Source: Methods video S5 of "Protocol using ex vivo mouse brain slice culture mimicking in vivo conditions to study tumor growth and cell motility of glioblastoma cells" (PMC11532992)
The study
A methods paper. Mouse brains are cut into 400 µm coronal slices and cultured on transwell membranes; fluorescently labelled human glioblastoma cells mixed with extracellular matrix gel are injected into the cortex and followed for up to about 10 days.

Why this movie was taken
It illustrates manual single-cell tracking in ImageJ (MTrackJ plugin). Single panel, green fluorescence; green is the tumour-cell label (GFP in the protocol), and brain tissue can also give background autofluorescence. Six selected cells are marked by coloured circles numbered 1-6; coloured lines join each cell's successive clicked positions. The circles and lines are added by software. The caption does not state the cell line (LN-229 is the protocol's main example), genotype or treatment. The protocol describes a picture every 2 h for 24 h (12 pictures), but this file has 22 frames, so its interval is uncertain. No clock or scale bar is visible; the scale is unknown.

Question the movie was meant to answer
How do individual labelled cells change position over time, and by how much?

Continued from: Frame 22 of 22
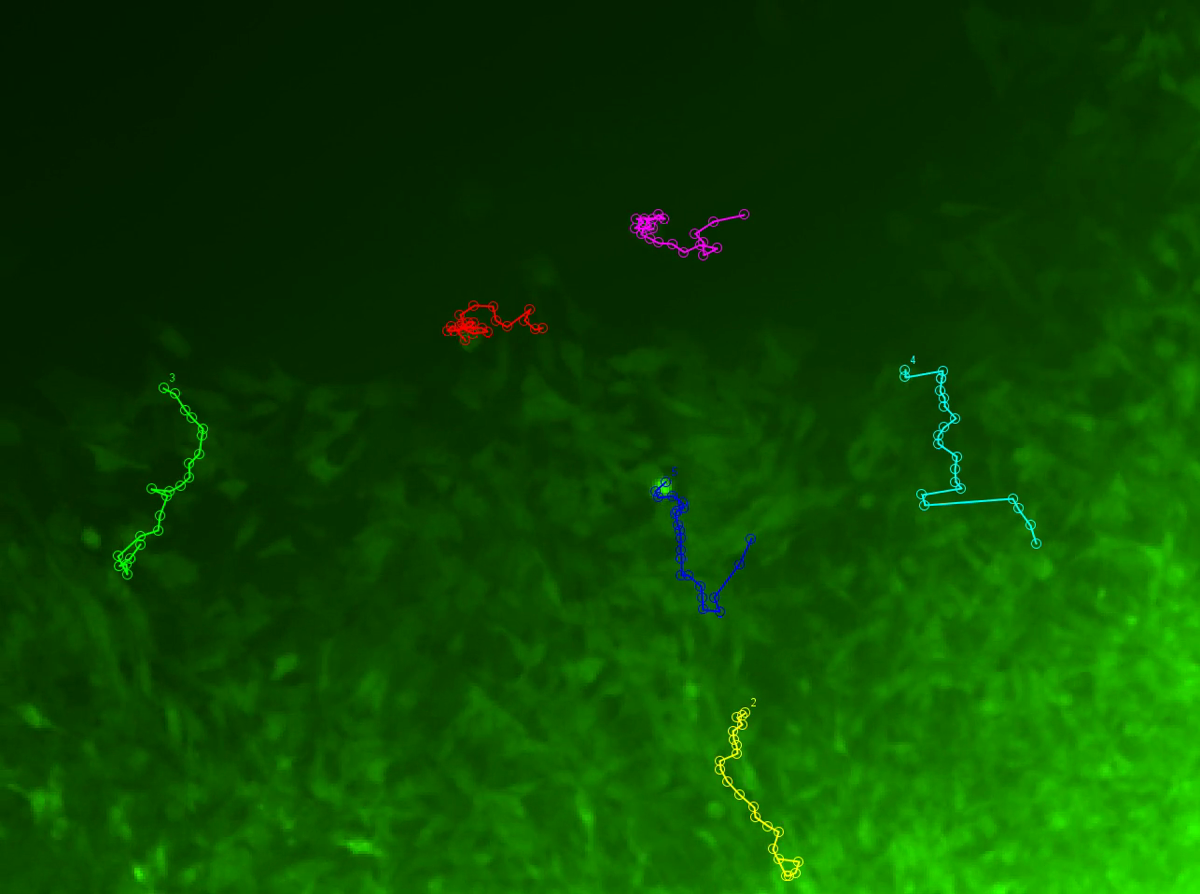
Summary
GFP-labelled glioblastoma cells spread from two populations and closed the gap between them. The movie has no clock, so times are frame numbers. At frame 1, a ragged sheet faced a very bright, dense mass across a nearly empty gap, with a few isolated cells beyond. By frame 4 the sheet's pointed margin had pulled in and the mass was advancing. By frame 7 spindle-shaped cells left the mass, sheet cells loosened outward, and a rounded cluster re-spread. Between frames 10 and 16 cells bridged and filled the gap, with strands and arches that soon broke up. By frame 22 a nearly continuous layer occupied the gap and its outer margin had moved into formerly dark space; the brightest part of the mass had stopped growing after frame 19.

In other work, glioma cells advance by a leading process, deformation of the nucleus and actomyosin contraction, in bursts (PMC5293275), and can also move as cohesive sheets and strands (PMC5602046); this movie shows shape changes and displacement, not the molecules. Crawling probably contributed most, while crowding pressure and division could also have contributed. One deep cell rounded up at frame 15 and became two-lobed at frame 16, the best candidate for a division.

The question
The movie answers this partly. Frame 22 holds the full tracks; frames 7, 13 and 16 show their phases. Cells 3 and 2 moved almost equally far overall, about three diameters of the rounded cell near cell 6, after early wandering (frames 1–7) and then sustained outward runs. Cell 5 went inward, then outward, finishing about two-thirds as far from its start. Cell 6 finished about three-fifths as far, mainly by runs before frame 12; cell 1 finished about half as far, and its body made one clear run, between frames 4 and 7. Cell 4 has the largest apparent displacement, but its leap at frame 5 and late sideways jump may be switches of cell.

The tracks are not corrected for motion of the field. The whole field jumps sideways by about a quarter of a cell width between several frames (around frames 3, 5, 9, 11, 15 and 19), and may drift by up to about a cell width by the end. Many small zigzags, and nearly all the late shuffling of cells 1 and 6, are therefore not crawling; with drift removed, cells 1, 5 and 6 would have moved less than their tracks show. Cell 2 after about frame 11, cell 3 late on and cell 6 after about frame 18 lie over bodies too faint or crowded to check. Speeds and real distances cannot be given.

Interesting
1. Between frames 7 and 22, cells 4 and 5 moved toward the free margin by little more than the cells around them did, so they were probably carried largely by a collective expansion that was strongest near the former gap. Cell 2's marker outran its neighbours moderately, and cell 3's moved several times farther than its own, which suggests real crawling there. Confidence is moderate for cells 4 and 5 and low for cells 2 and 3, whose bodies become hard to follow. Fixed tissue landmarks, with division blocked or contractility inhibited, would separate these causes.

2. A bright body lies at or beside cell 5's marker from frame 7 to frame 22, compact from about frame 13, so it is probably cell 5 itself. It could be crawling in a compact form, being carried by neighbours, or dying. Its persistence argues against a brief mitosis, though the interval is uncertain. Confidence is low to moderate. Sparse membrane and nuclear labels with a death reporter would test this.

3. The rounded cell near cell 6 dimmed slowly, then vanished between frames 11 and 12. That suggests detachment or lysis, although a focal change is possible. Confidence is low to moderate; a death reporter and focal stacks would decide.

4. Strands and arches formed and broke up (frames 13–19), suggesting short-lived cell chains, perhaps following a shared substrate. Confidence is low, because overlapping depths could mimic them. Confocal stacks with two-colour cell mixtures and matrix or vessel labels would help.

